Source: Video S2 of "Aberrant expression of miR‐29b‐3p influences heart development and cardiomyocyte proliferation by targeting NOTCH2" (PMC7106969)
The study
The authors ask whether the microRNA miR-29b-3p plays a part in heart development. They inject zebrafish embryos at the 1-4 cell stage, into the yolk, with a miR-29b-3p mimic or a negative-control mimic (miR-NC), then examine general development and the form and function of the heart.

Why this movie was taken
It is one of two recordings of cardiac contractions in living embryos. The embryos are Tg(cmlc2:EGFP), in which heart muscle cells (cardiomyocytes) are green; the rest of the embryo is seen in dim transmitted light. One embryo, single panel. The file has no descriptive caption. From the file order and the frames this is probably the miR-29b-3p mimic embryo, with the other video being the miR-NC control, but this is not stated. The age is not given for the video; the paper's still images of heart morphology are at 72 hours post-fertilisation. Frame interval and scale are not given, and no clock or scale bar is visible in the frames supplied.

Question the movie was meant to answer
What are the shape and beating of the heart like in an embryo given this injection?

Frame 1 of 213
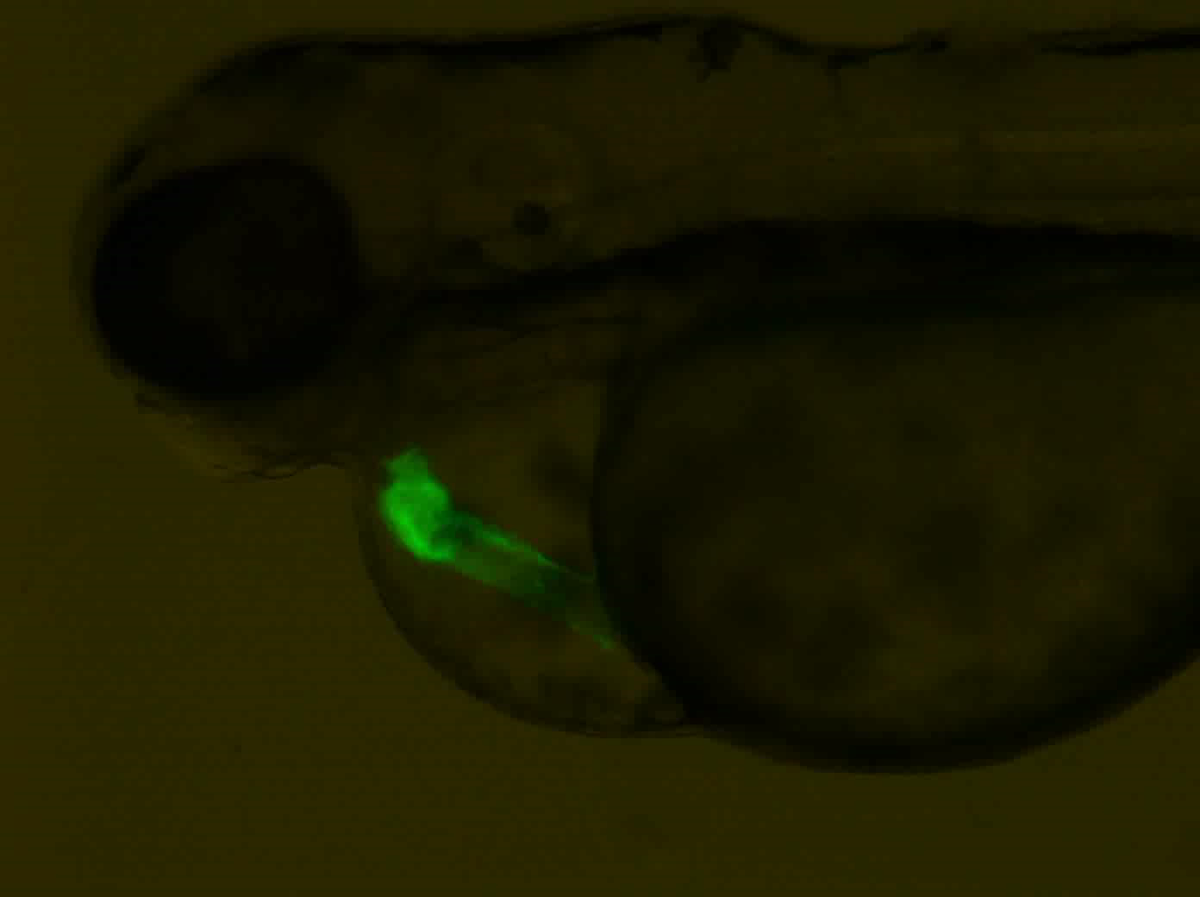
The two-chambered heart of this embryo is stretched into a nearly straight line across a swollen pericardial cavity, where a 72 hpf heart would normally be looped, with atrium and ventricle almost side by side. Cardiomyocytes, marked by cmlc2:EGFP, form a compact, bright ventricle under the head, tapering into what is probably the outflow end. Behind a narrowing that is likely the atrioventricular canal, a dimmer, elongated tube, the presumed atrium, runs back to the yolk. Its weaker signal fits a thin, stretched wall, although cmlc2 reporters are often dimmer in the atrium anyway.

Normally, pacemaker cells at the venous pole start each beat; excitation crosses the atrium, pauses at the canal, then spreads through the ventricle, driving blood from the yolk side to the outflow tract. The experiment asks whether excess miR-29b-3p, which would repress its target mRNAs, disturbs the building of this pump or its beating.

The clear space bulging around the heart indicates pericardial oedema. Failed looping could weaken pumping and cause fluid to build up, or the swelling could itself stretch the heart; one frame cannot separate these. The eye, ear and trunk are formed, so development has not broadly failed. Contraction cannot yet be judged.

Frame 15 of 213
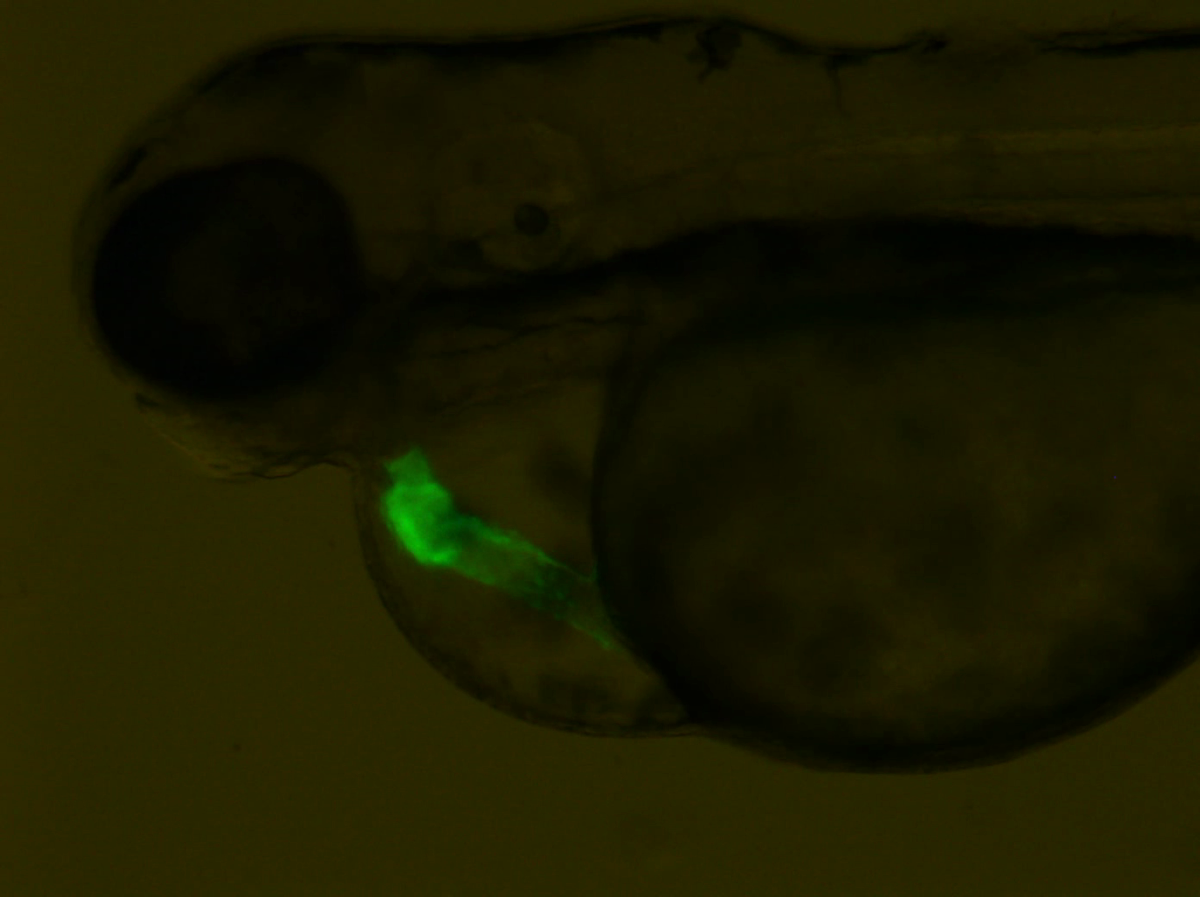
The heart is beating: in this interval the ventricle fills once and empties once. At frames 2–4 the cmlc2:EGFP-marked ventricle is a little slimmer and its inlet begins to open while the atrium is still long. By frames 5–9 the ventricle has lengthened around a dark lumen, while the atrium narrows toward the yolk, brightens and bulges just behind the atrioventricular canal. This probably shows atrial contraction pushing blood forward into a relaxed ventricle. At frames 10–14 the ventricle has shortened and drawn the canal toward the outflow end, keeping a dark pocket at its inlet; by frame 15 it is a compact, bright mass, as expected when its cardiomyocytes contract and thicken the wall. The atrium is then a longer, more even tube. The compact ventricle described in frame 1 was therefore partly a phase of the beat.

The heart's image is renewed only every three to five frames, so fast steps are missed and short holds mean little. A second filling has not yet come, so the cycle length is still unknown.

Electrical conduction and contraction thus work in both chambers, but the heart stays nearly unlooped and the pericardium stays swollen throughout. Without visible blood cells, stroke output cannot be judged, and without the frame interval, neither can heart rate.

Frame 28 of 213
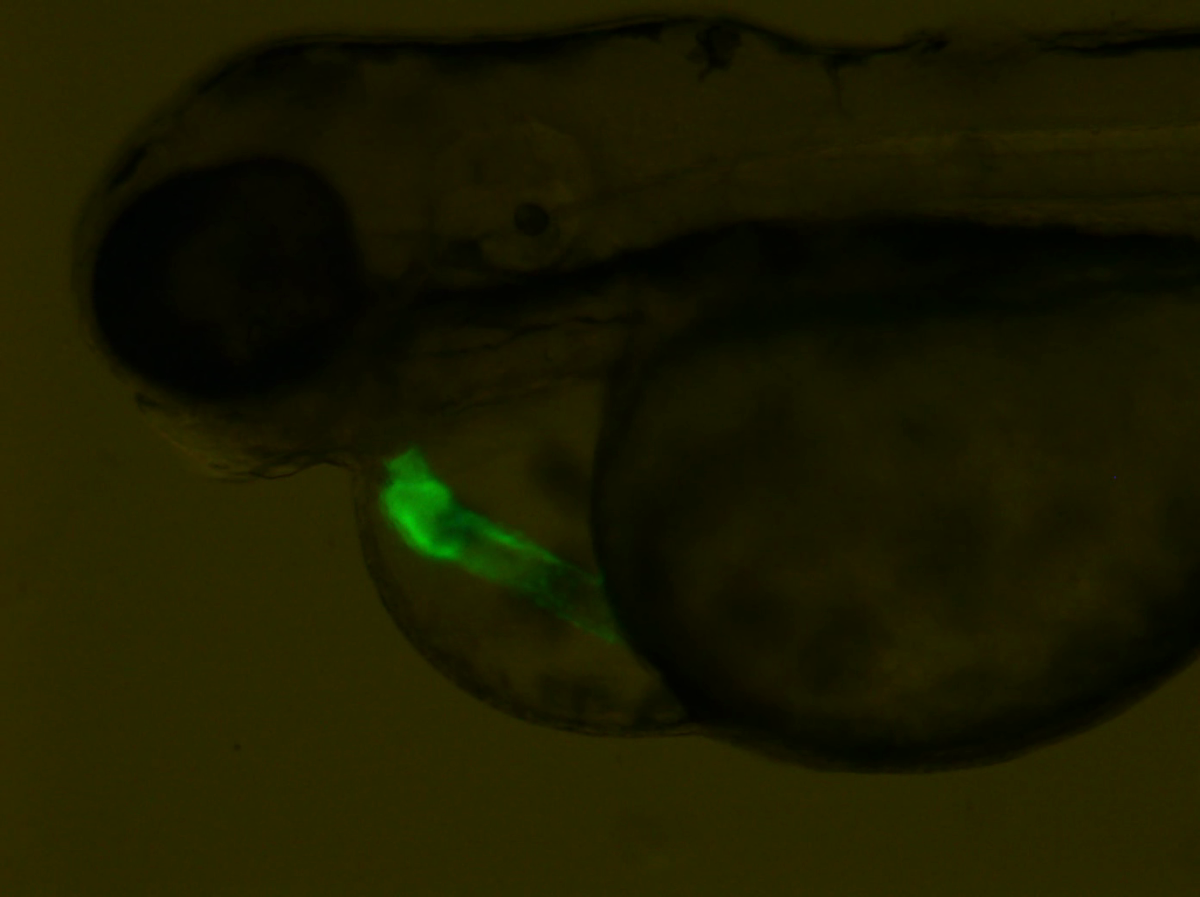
The ventricle stays contracted for most of this interval and only starts to let go at its end. From frame 15 to 23 the cmlc2:EGFP-marked ventricle is compact and bright, and its canal side draws slightly farther toward the outflow end, so its cardiomyocytes probably hold tension or shorten a little more. By frames 24–28 the canal has edged back, the outline is slightly smoother, and the atrial wall looks less speckled, with a brighter upper edge near the canal. That fits the first step of ventricular relaxation while venous blood fills the atrium, although a wall turning edge-on could brighten too.

No lumen opens and neither chamber visibly empties, so one cycle lasts longer than 15 frames. The small ventricle is better read as held contraction or slow relaxation than as an empty chamber resting between beats. It need not be abnormal: in the paper's other recording, presumably the control, a looped heart also keeps its ventricle small for about 60% of each cycle.

The atrium does not beat alone during this phase, so nothing here looks like atrioventricular block. Whether the rhythm is slow or irregular needs further beats.

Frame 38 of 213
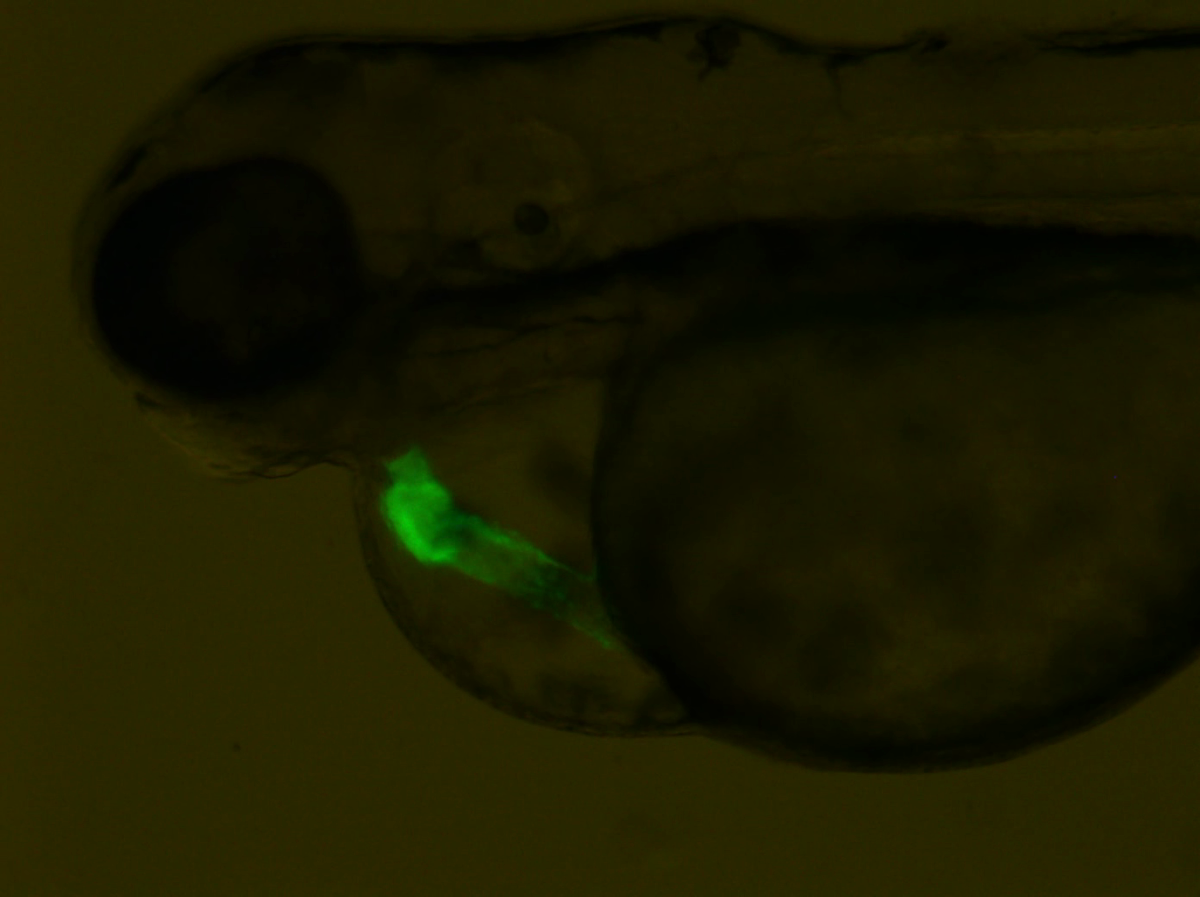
The heart has completed a second beat, and its ventricle is contracted again. By frames 29–32 the atrium has narrowed toward the yolk and bulges just behind the canal, with brighter walls, while the ventricle is stretched long around a dark lumen. This fits an atrial contraction, starting at the venous pole, that loads the ventricle. By frame 33 the cmlc2:EGFP-marked ventricle has shortened and drawn the canal toward the outflow end, so it has probably ejected. By frame 38 it is slightly more compact still, as its cardiomyocytes keep shortening or hold tension, and the atrium is a long, speckled tube that is presumably refilling.

The same filled shape appeared at frames 5–9, so one cycle lasts roughly 23 frames, give or take the four or five frames between fresh images. Filling and emptying each fall between single images, so their true speed cannot be read. One ventricular emptying follows each atrial push, which supports intact conduction from atrium to ventricle rather than atrioventricular block. Testing regularity needs a third beat.

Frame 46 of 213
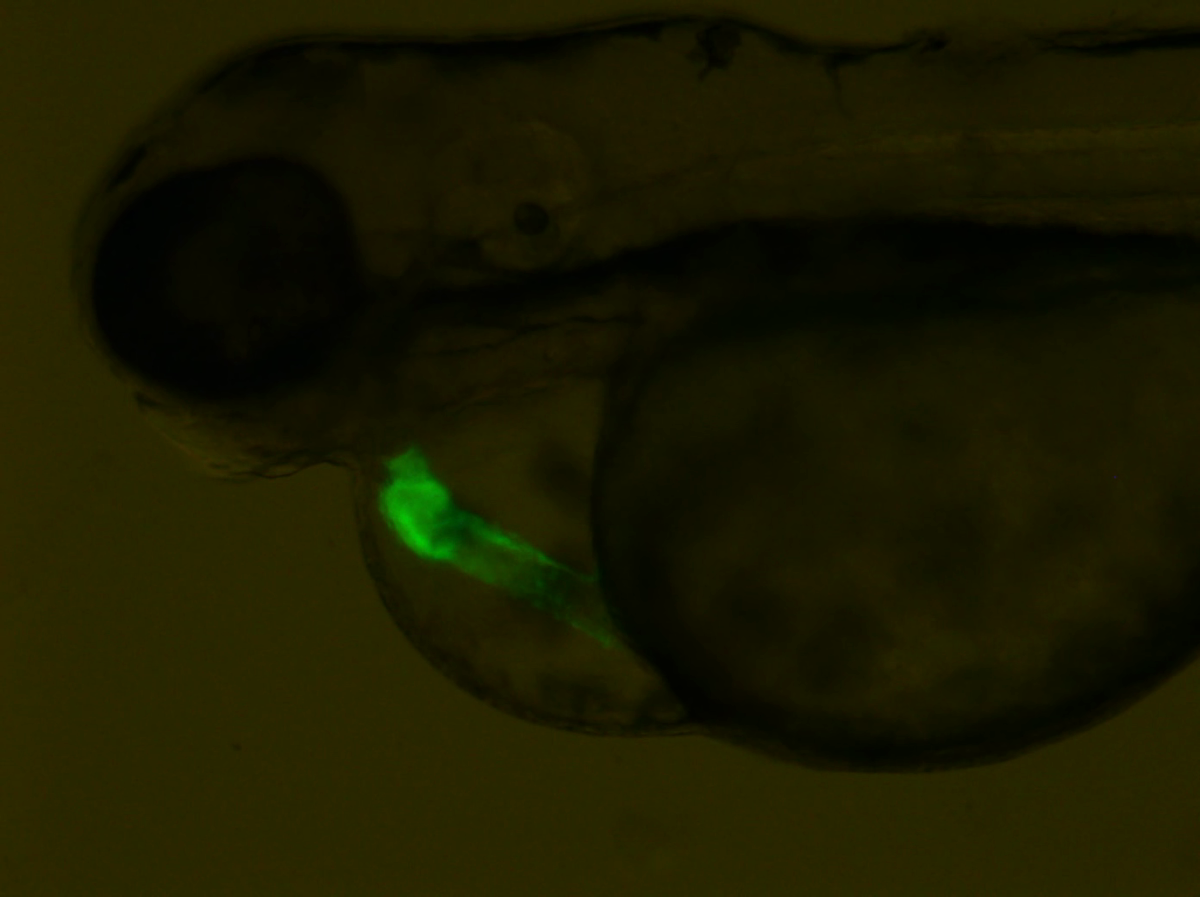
The ventricle stays contracted and tightens slightly, with no atrial push and no new filling. From about frame 42 the cmlc2:EGFP-marked ventricle is a little rounder and its canal side has drawn in further toward the outflow end, so its cardiomyocytes are probably still shortening or holding tension rather than relaxing. The upper atrial wall near the canal stands out more brightly, as it did late in the previous contraction, while the atrium, long and speckled, presumably takes in venous blood. A small tilt of the heart could add to the same look.

The ventricle gains no lumen, so filling has not begun. No extra beat breaks the phase, and the atrium does not beat alone, so conduction again shows no sign of block. If the rhythm is regular, the next filling should come near frames 52–54.

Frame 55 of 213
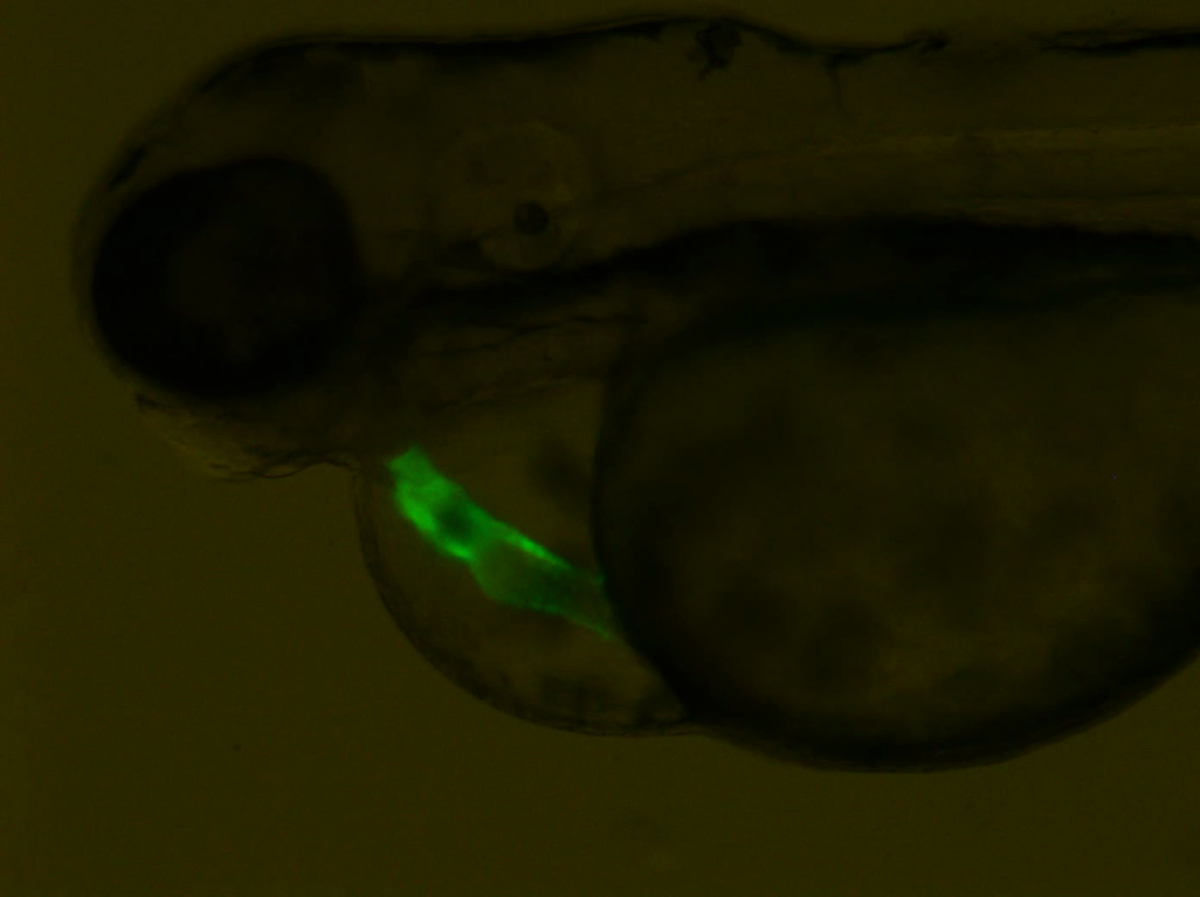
The heart has begun its third beat, and its ventricle relaxes before it fills. At frames 47–50 the cmlc2:EGFP-marked ventricle becomes slimmer and longer, the canal edges toward the yolk and the atrial wall loses its speckle, while the atrium stays long and broad to the yolk. The first change is therefore probably ventricular cardiomyocytes letting go. By frame 51 the ventricle is long around a dark lumen, the canal has moved farther toward the yolk, and the atrium bulges behind it with brighter walls, as expected if its own muscle is now contracting.

This filling comes about 22 frames after the last and close to its predicted time, so the rhythm is nearly regular. Frames 51–55 repeat one image, so they do not show the ventricle pausing before it empties.

The atrial bulge could also be partly passive, because in a heart tethered at both ends a lengthening ventricle would shorten and widen the atrium. The ventricle's early loosening also supports reading the long compact phase as contraction and slow relaxation.

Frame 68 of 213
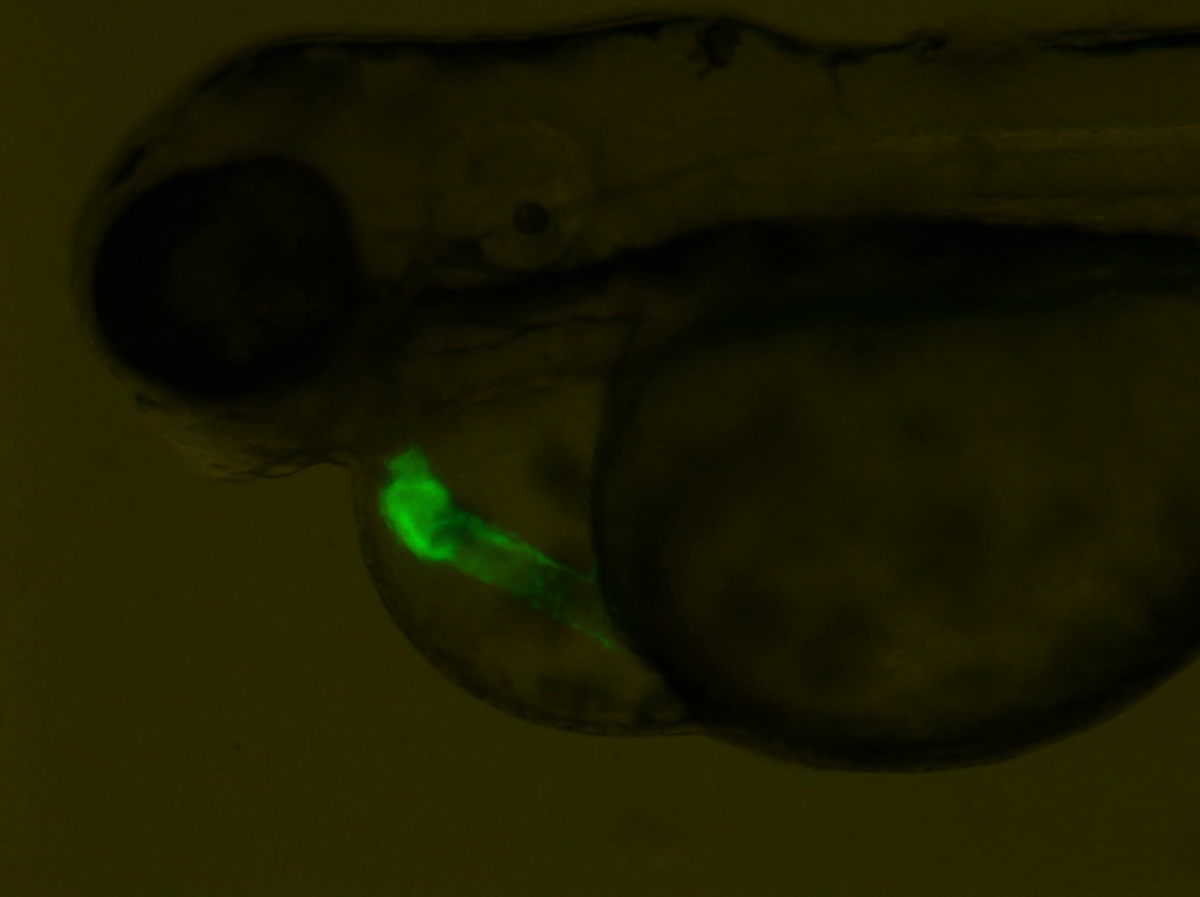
The ventricle has completed its third emptying, caught here part-way, and is compact again. At frames 56–59 the cmlc2:EGFP-marked ventricle has shortened and broadened, pulling the canal toward the outflow end, yet it keeps a dark lumen. By frame 60 that lumen has closed to a fold at the canal as the walls come together. The intermediate shape is one image, so it shows that the lumen closes last near the inlet but does not show that this beat is slower than the one before.

As the canal moves forward, the atrium loses its bulge, dims and becomes a longer tube. Its wall near the yolk is already speckled at frames 56–59 and has moved outward by frame 60, probably as its muscle relaxes and it draws in venous blood. To frame 68 the ventricle only rounds up, and the dark curved fold persists at the canal, perhaps its inlet pulling inward. The compact ventricle is shorter but also broader, so shortening alone does not prove strong ejection; part of the change may be tilt. The heart remains unlooped.

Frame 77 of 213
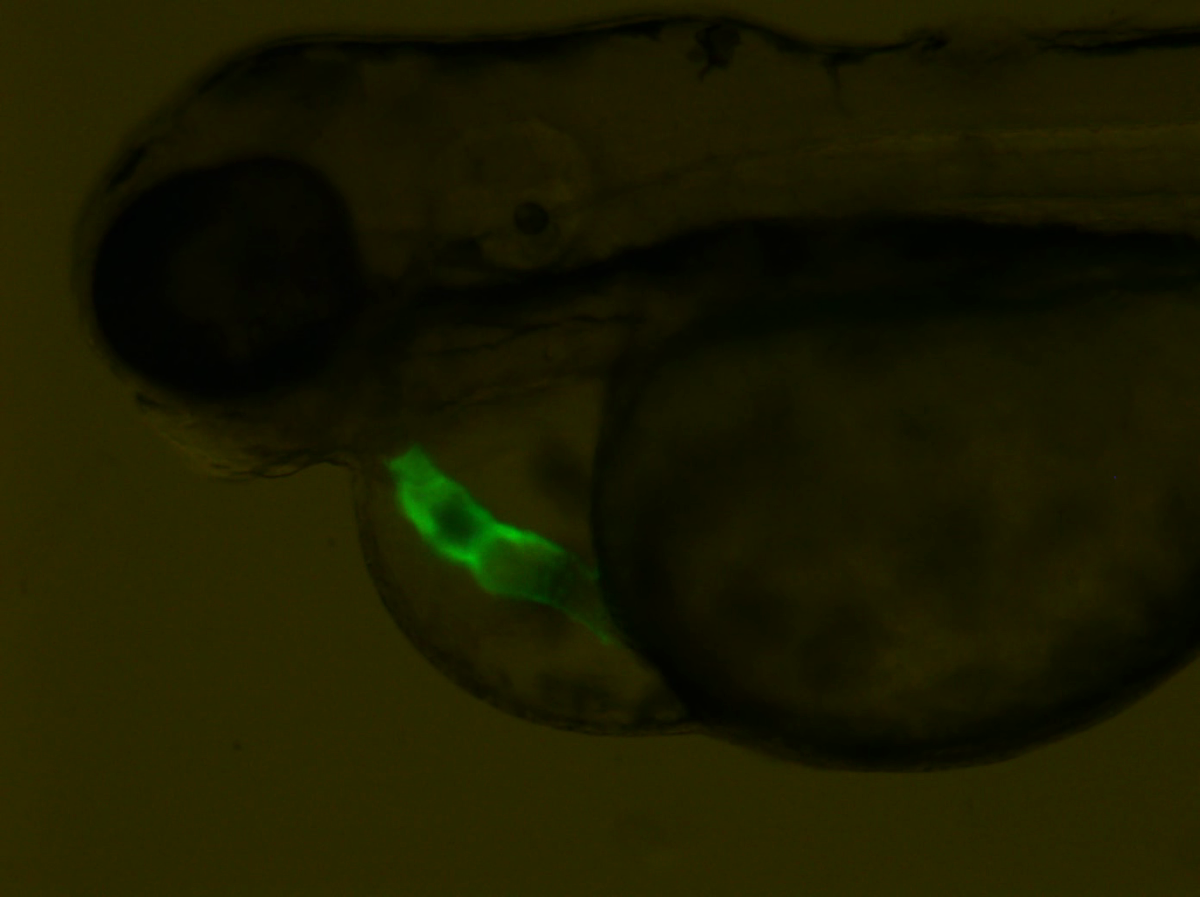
The heart has entered its fourth filling, and the rhythm looks nearly regular: filled shapes now recur at frames 5–9, 29–32, 51–55 and 73–76, about 22–23 frames apart. The compact ventricle persists to frame 72. By frame 73 its cmlc2:EGFP-marked walls have parted around a dark lumen, the canal has shifted toward the yolk, and the atrium already bulges behind it, brighter and drawn in at its yolk end. A steady pacemaker, rather than an erratic one, would explain this, though without the frame interval its rate is unknown.

By frame 77 the lumen is darker, the canal is a sharper waist and the atrium is shorter and rounder in front. Because the atrium was already contracted at frame 73, this second image probably shows the end of the atrial push, with the ventricle near its fullest, rather than the push's beginning. Relaxation of the ventricle may have come before frame 73, in the gap between images. The ventricle has not yet visibly emptied.

